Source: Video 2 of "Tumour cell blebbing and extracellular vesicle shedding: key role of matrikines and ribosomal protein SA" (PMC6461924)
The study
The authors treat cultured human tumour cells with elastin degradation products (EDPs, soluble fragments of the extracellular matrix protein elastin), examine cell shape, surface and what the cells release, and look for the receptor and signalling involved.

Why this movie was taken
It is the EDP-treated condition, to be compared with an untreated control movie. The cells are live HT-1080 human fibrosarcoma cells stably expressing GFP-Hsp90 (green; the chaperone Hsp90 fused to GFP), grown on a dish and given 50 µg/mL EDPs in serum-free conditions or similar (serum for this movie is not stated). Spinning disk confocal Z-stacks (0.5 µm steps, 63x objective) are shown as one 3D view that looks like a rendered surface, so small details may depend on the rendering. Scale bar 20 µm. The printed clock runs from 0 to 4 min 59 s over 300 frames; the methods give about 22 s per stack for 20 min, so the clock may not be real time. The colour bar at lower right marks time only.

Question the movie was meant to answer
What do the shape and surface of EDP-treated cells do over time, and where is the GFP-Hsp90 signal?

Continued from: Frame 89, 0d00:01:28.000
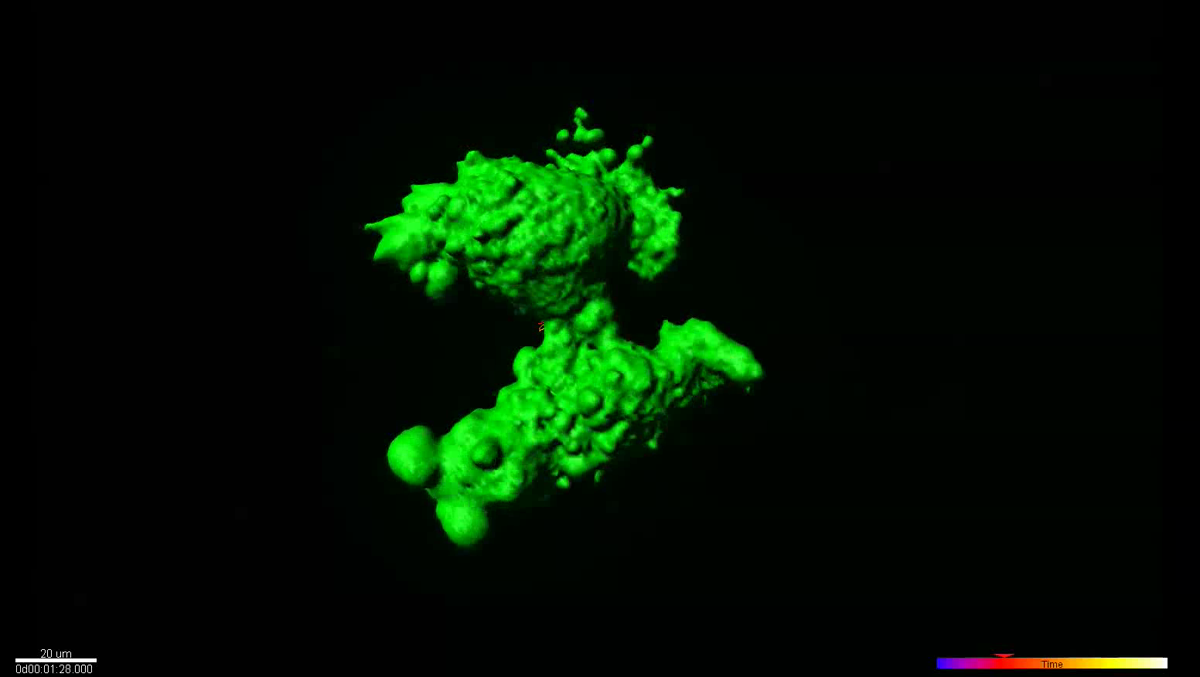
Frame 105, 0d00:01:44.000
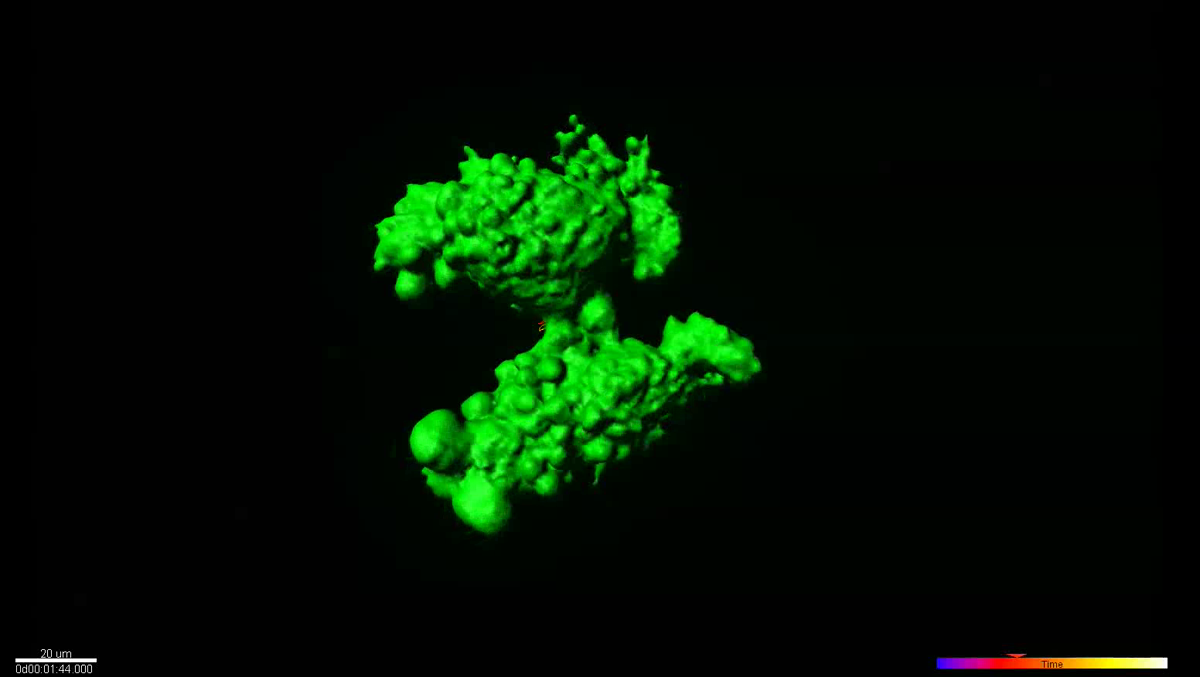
The lower cell changes how it vents pressure, from one broad bulge to many small blebs. The smooth mass at its blunt end loses its flank knob, becomes a dome, then sinks and breaks into lumps, while rounded knobs about 3-5 µm wide swell across the body. The retracting bulge is probably returning cytosol that leaves through many weak cortical points; widespread cortical contraction could look similar. The long process also turns from smooth to scalloped, but its tip stays put.

The two tip blebs move inward by about 6 µm without much shrinking, and a side view of the same cells shows them climbing roughly 9 µm away from the dish on the tip as it narrows beneath them. Their travel with the retracting end argues that they remain attached, and their GFP-Hsp90 shows no obvious loss. A small pointed projection left beside them may mark a lasting adhesion.

The upper cell draws in its tip spikes, becomes knobblier, and carries a round bleb beneath the tapered end. The bodies beyond its far edge become a branched, knobbed projection joined to the cell, which again favours beaded stalks over release, though one tip bead still looks barely connected.

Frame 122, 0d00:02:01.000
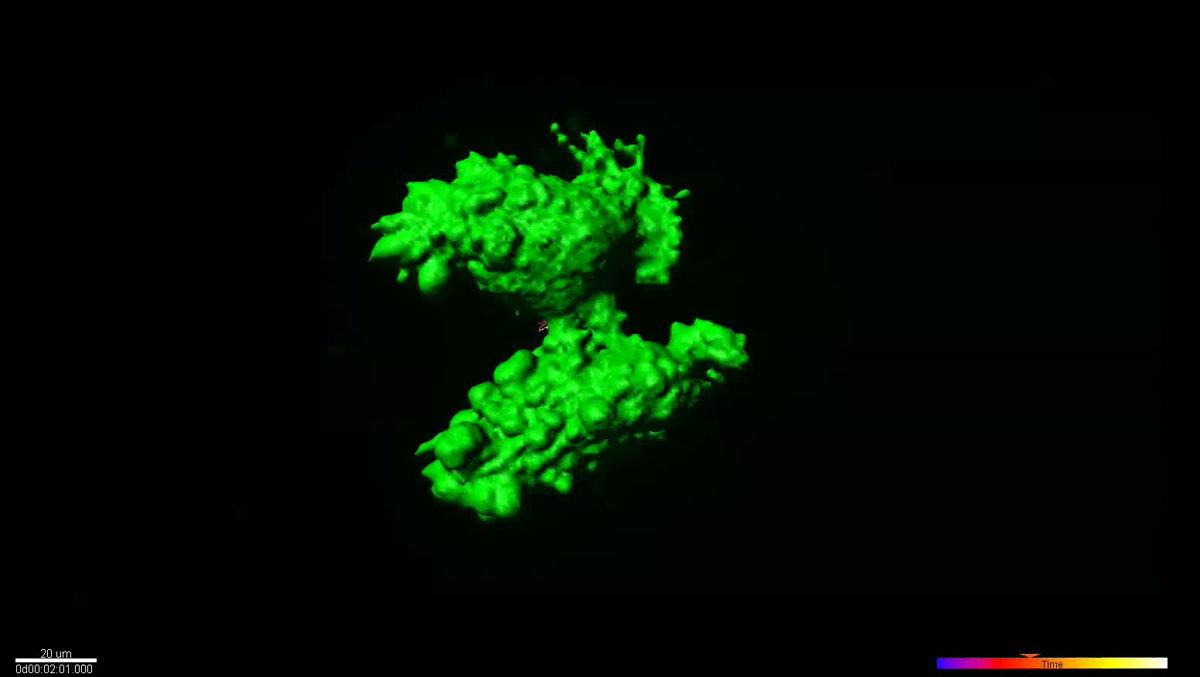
The lower cell finally draws in its two long-lived tip blebs. The sphere moves inward by about 6 µm, shrinks modestly and sits against the body, while its neighbour collapses into a low, lumpy mass. Shrinkage with inward travel argues strongly that both were tethered blebs emptying back into the cell, not shed vesicles. A thin spike left beside the sphere is probably a retraction fibre still anchored to the dish, and small fragments along the underside may be similar remnants.

As the tip retracts, new outlets open on the body: a round bleb about 9 µm wide appears early on the face and subsides into lumps by the end, while another on the upper flank rises slightly later and persists. Many small knobs flatten, and the long process shortens by about 3 µm, so contraction probably continues.

The upper cell sharpens its tapered end into pointed lobes, and the bleb beneath moves inward and loses its roundness. Its far-edge projection thins into knob-tipped stalks; faint spots beyond them remain unresolved.

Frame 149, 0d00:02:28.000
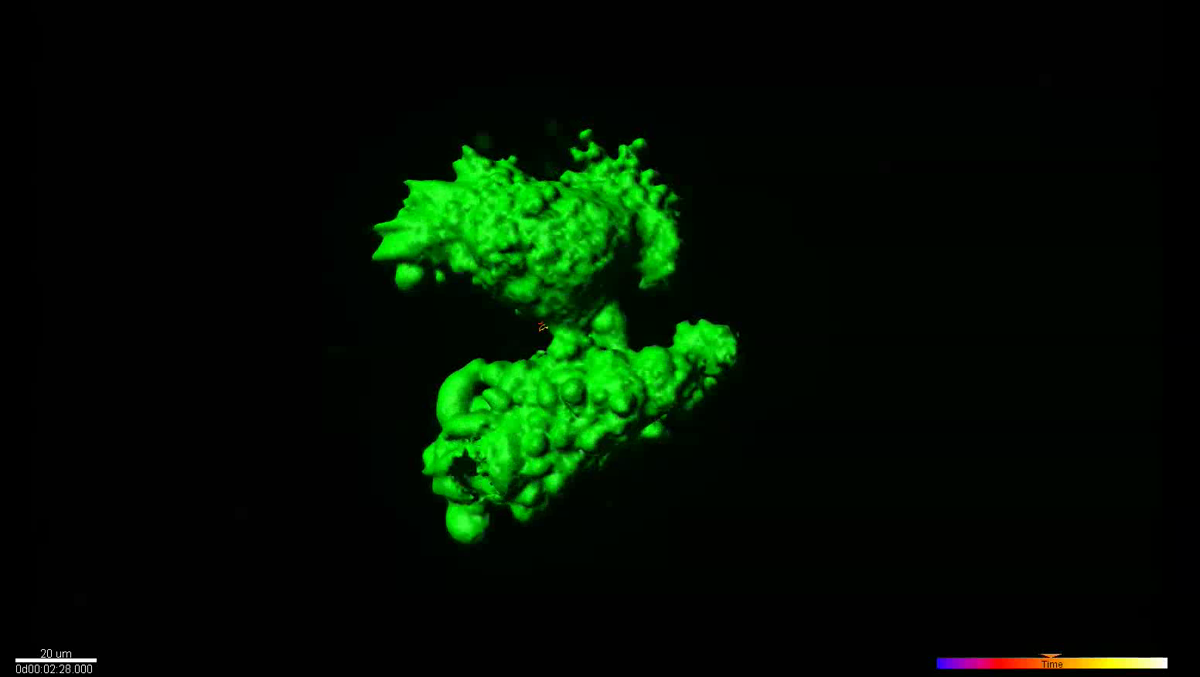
The lower cell finishes drawing in its long-lived sphere, which shrinks steadily and disappears into the blunt end about two-thirds of the way through. This confirms a reversible bleb rather than a shed vesicle. Face blebs swell beside it, then flatten, while an upper-flank bleb grows slowly and doubles. As the sphere vanishes, a curved, sausage-shaped bleb nearly 20 µm long abruptly forms along this flank and then holds. Its shape suggests membrane peeling sideways from the cortex, as in the travelling blebs of other cells, though merging of adjoining blebs would look similar. Late on, a round bleb about 10 µm wide erupts beneath the tip.

Between these two outlets, pits appear and join into a gap about 8 µm across. GFP-Hsp90 there has probably dropped below the rendering threshold as cytosol thinned or moved into the blebs; a vacuole could also exclude it. Bright neighbouring blebs argue against lysis, but this gap has not yet closed as the earlier pits did.

The upper cell retracts the bleb beneath its tapered end, sharpens its spikes, then broadens them as a new bleb appears there.

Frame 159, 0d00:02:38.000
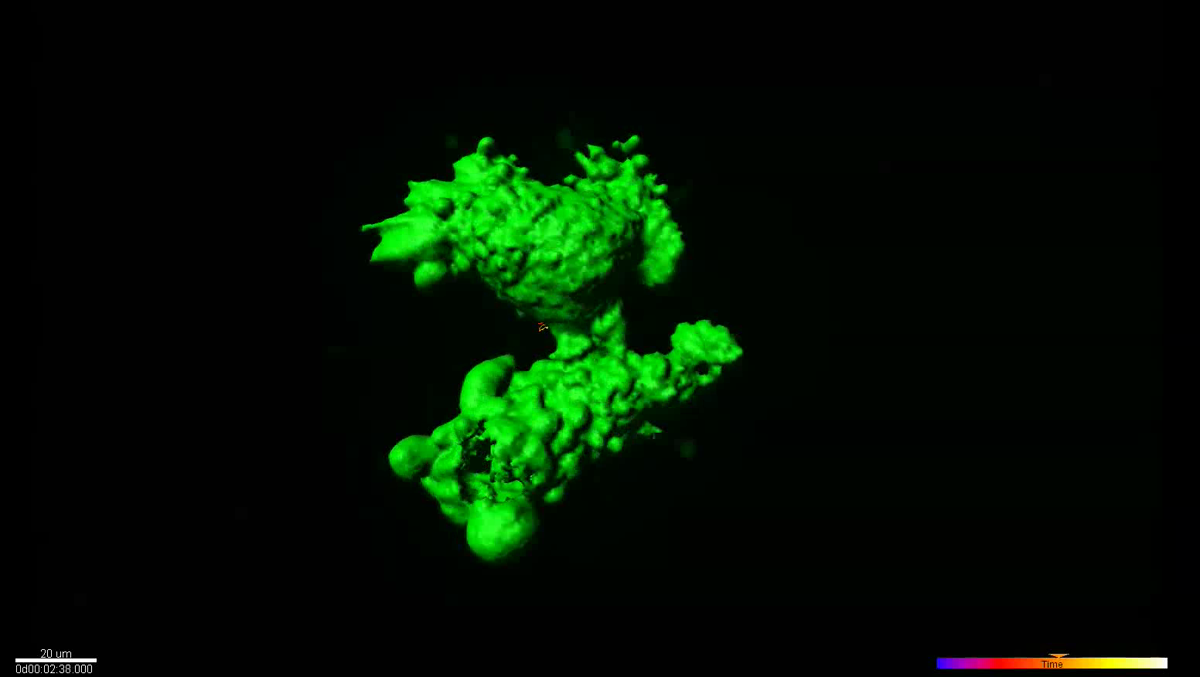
The lower cell keeps venting pressure through its blunt end, and its newest blebs seem to draw on cytosol from the body. The bleb beneath the tip quickly widens from about 10 to 17 µm, then holds. Midway, a second bleb, about 10 µm wide, balloons from a small knob on the far side of the tip. Meanwhile the rounded knobs over the body shrink into finer lumps, consistent with pressure relief, though rebuilt cortex could do the same.

Between these outlets the gap spreads into a ragged patch instead of closing, so this zone is recovering less readily than the earlier pits. GFP-Hsp90 stays strong in the adjoining blebs, which still favours locally thinned or displaced cytosol over lysis. The sausage-shaped bleb shifts inward by roughly 5 µm, straightens and shortens somewhat, so it is probably starting to retract while the contracting cell end carries it along.

The upper cell draws the bleb beneath its tapered end inward and sharpens the tip. A far-edge bead briefly looks separate, but release is unproven.

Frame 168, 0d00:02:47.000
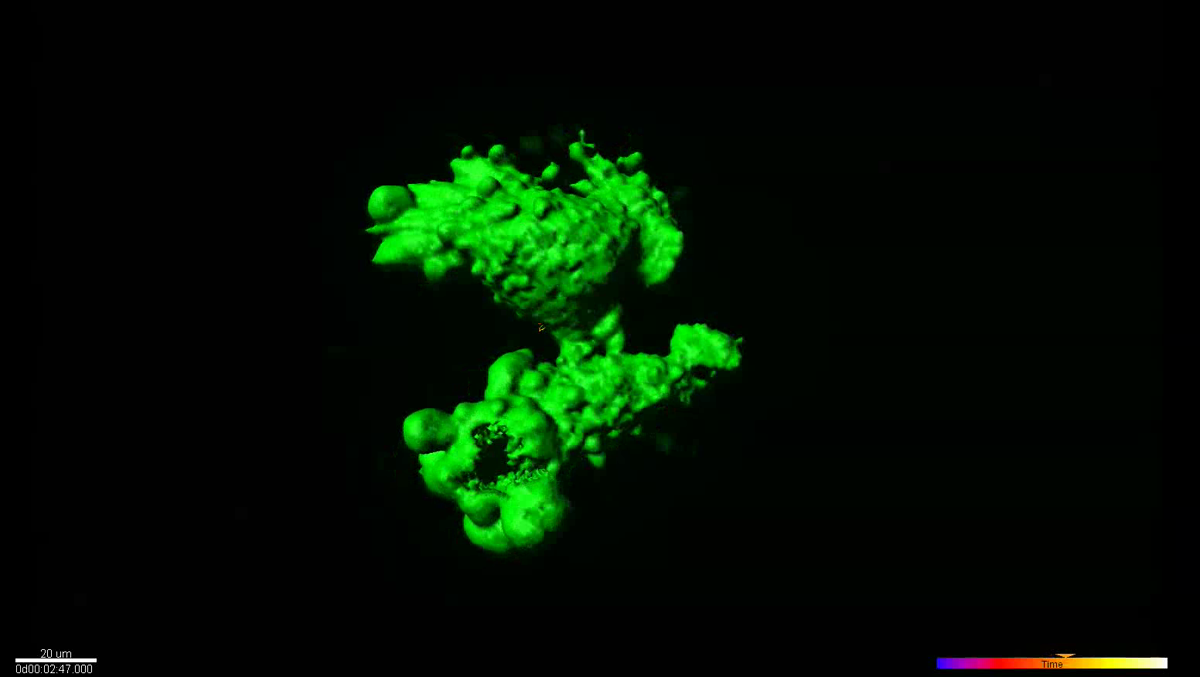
The lower cell keeps its blunt end weakly held, with new bulges rising as older ones empty. A broad, smooth bulge swells beside the GFP-Hsp90 gap, which widens to more than 10 µm and then narrows slightly. A side view of the same cells shows this bulge as a large, rounded bleb, roughly 20 µm wide by the printed bar, with the gap lying between it and the far-side bleb on the upper surface. Neighbouring parts of the cells reach as high or higher and are still rendered, so the gap is unlikely to be a bleb cut off at the top of the imaged stack. It may be a thin zone where GFP-Hsp90 is too dilute to render, a vacuole with little cytosol over it, or a real hollow between blebs; the swelling beside it still argues against a collapsing cell.

The bleb beneath the tip becomes lobed, and a smaller round bleb appears beside it, while the bleb on the tip's far side persists and travels inward by about 4 µm. The sausage-shaped bleb shortens, suggesting retraction, and knobs along the body flatten.

The upper cell abruptly inflates a spherical bleb about 10 µm wide at its tapered tip, then holds it, as the bleb beneath flattens. Far-edge knobs look more isolated, but thin stalks could still tether them.

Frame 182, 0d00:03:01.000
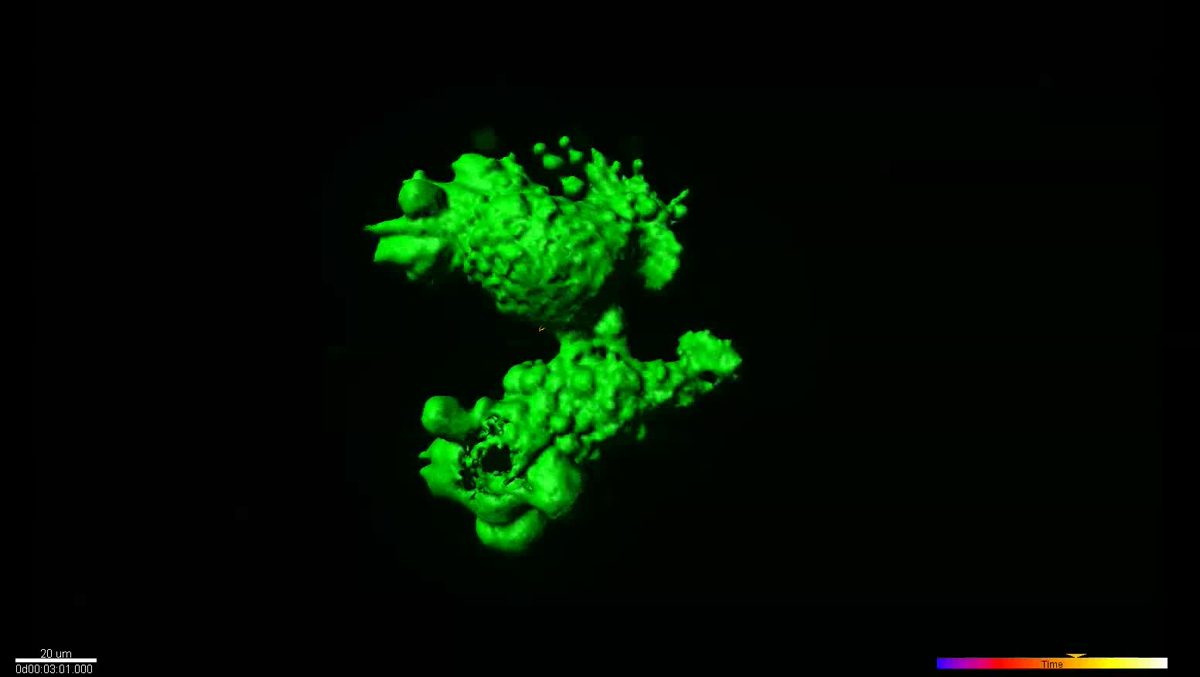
The lower cell is now mostly retracting, as expected if actomyosin has rebuilt beneath its older blebs. The sausage-shaped bleb shortens steadily and sinks into a cluster of flank knobs, while the bleb on the tip's far side travels about 5 µm inward with little shrinkage, still apparently tethered. The smooth bulge beside the GFP-Hsp90 gap loses its dome shape and a groove forms beside it. The gap fragments and spreads before its main opening narrows to about 7 µm, as would happen if thinned cytosol is being replenished while the neighbouring bleb begins to empty, though a vacuole is not excluded. Late on, rounded knobs swell over the body, perhaps taking up returning cytosol.

The upper cell draws its spherical bleb about 8 µm inward at nearly constant size, past a thin tip spike that stays in place, probably a retraction fibre still anchored to the dish. Its shoulder raises a broad, smooth bulge. Several GFP-Hsp90-containing bodies beyond the far edge now lack visible links; earlier ones rejoined stalks, so release remains possible but unproven.

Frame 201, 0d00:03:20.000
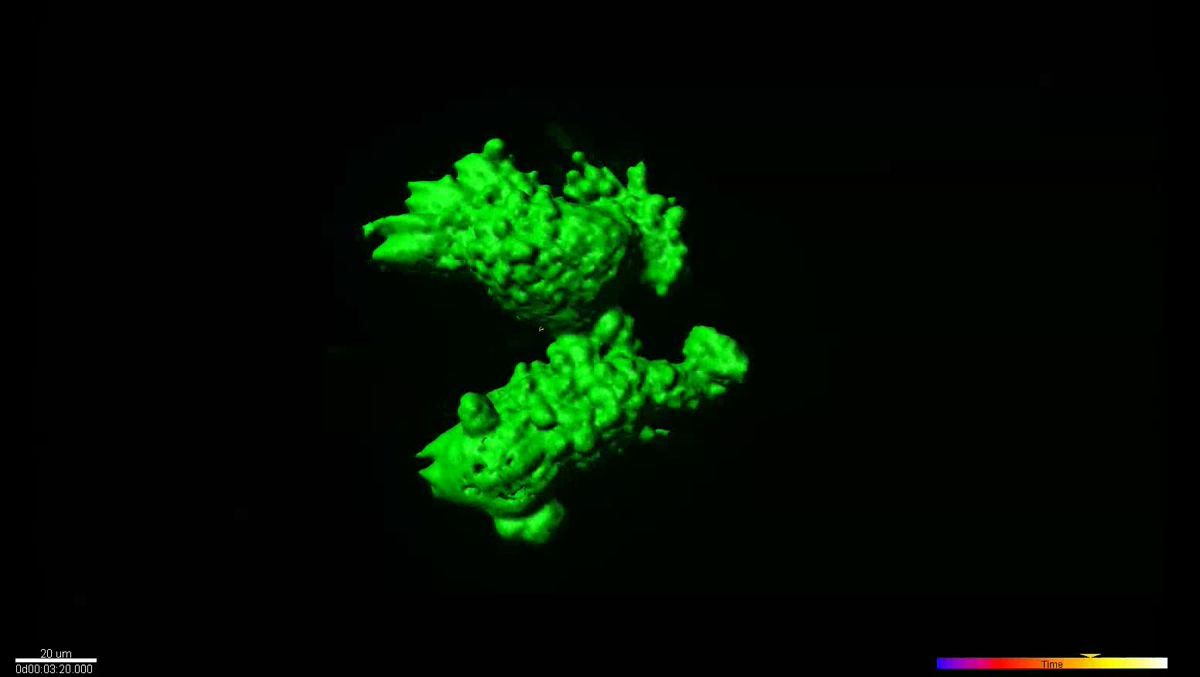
The lower cell largely recovers at its blunt end: the GFP-Hsp90 gap breaks into pits early, briefly reopens in part, then closes to a few small pits while the smooth bulge beside it flattens into the body. Refilling as the bulge subsides fits cytosol returning to a zone that had become too dilute to render. It makes lasting membrane damage unlikely and a stable vacuole less likely, though a collapsing one remains possible. The far-side bleb travels about 8 µm inward with modest shrinkage. The bleb beneath the tip tucks under the cell and looks smaller and lobed from above, but a side view of the same cells shows it still round and about as wide as before, so it has not yet emptied. The cell body meanwhile roughens into coarse knobs, so weak cortical sites probably persist, and its process toward the upper cell grows into a rounded finger.

The upper cell absorbs its spherical bleb, leaving the tapered end serrated with spikes, while its shoulder bulge breaks into lumps. Beyond its far edge, most of the separate bodies give way to a knobbed, branched projection, again favouring thinly tethered beads over release.

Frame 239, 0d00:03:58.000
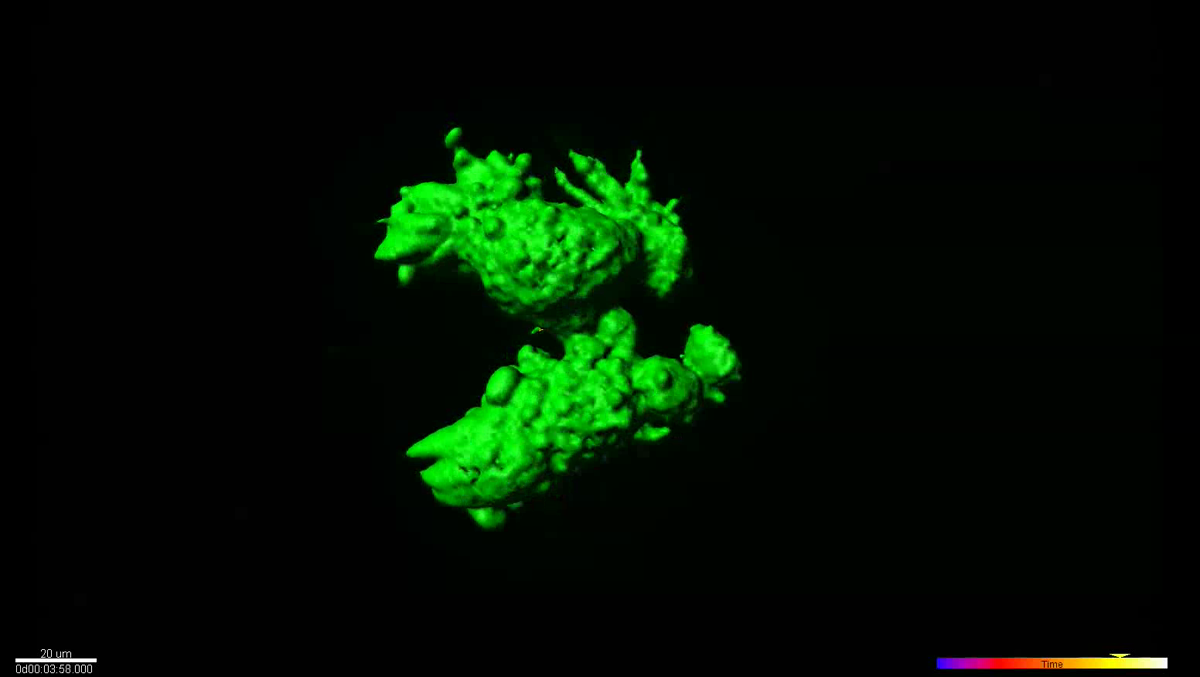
The lower cell clears its older blebs and opens new outlets further back, so weak cortex is no longer confined to its blunt end. The far-side bleb sinks into the body by mid-interval, and the one beneath the tip shrinks steadily until almost gone; both therefore emptied back into the cell rather than being shed. As they retract, the blunt end becomes a smooth dome and body knobs flatten, probably because rebuilt actomyosin holds the membrane more evenly. Late on, an ovoid bleb about 10 µm long rises on the upper flank and holds, a broad bulge swells at the base of the long process, and a small bleb appears beneath the tip. GFP-Hsp90 pits close, reopen, then partly close, so this zone is still unstable.

The upper cell raises and retracts a bleb beneath its tapered end while its body knobs flatten. Beyond its far edge, beads join into chains that thicken into tapered fingers, strengthening the tethered-projection reading. A knob-tipped stalk grows from its shoulder, but no detachment is visible.

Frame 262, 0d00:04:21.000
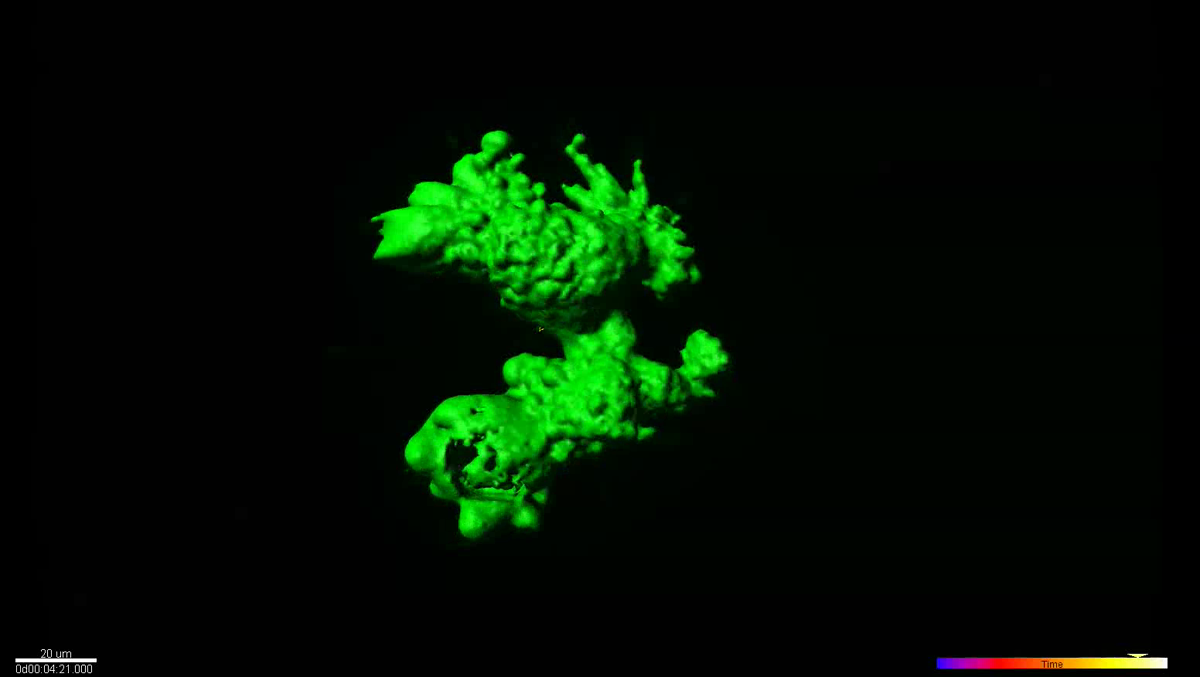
The lower cell's blunt end fails again as a pressure-bearing cortex. Early on, round blebs abruptly appear at its tip and underside, the larger ones about 8 µm across, and then hold. The GFP-Hsp90 gap reopens at the same moment as two ragged openings. One nearly closes, while the other stays more than 10 µm across as a smooth dome swells around it. A side view of the same cells shows a perforated roof over this dome, lower than the rest of the cell, so the roof is not cut off by the imaged stack. This repeated link with swelling favours cytosol too dilute in GFP-Hsp90 to render, although a large vacuole is possible, and the bright GFP-Hsp90 around it argues against general leakage.

The older upper-flank bleb is absorbed as coarse knobs swell over the body. These flatten as the dome rounds up and a new flank bulge appears, consistent with cytosol moving toward new outlets, though cortical rebuilding could contribute. The bulge at the long process's base collapses, leaving a thinner neck, and its tip retracts by about 3 µm.

The upper cell absorbs the bleb beneath its tapered end, coarsens its surface knobs and thickens its shoulder stalk. No release is visible.

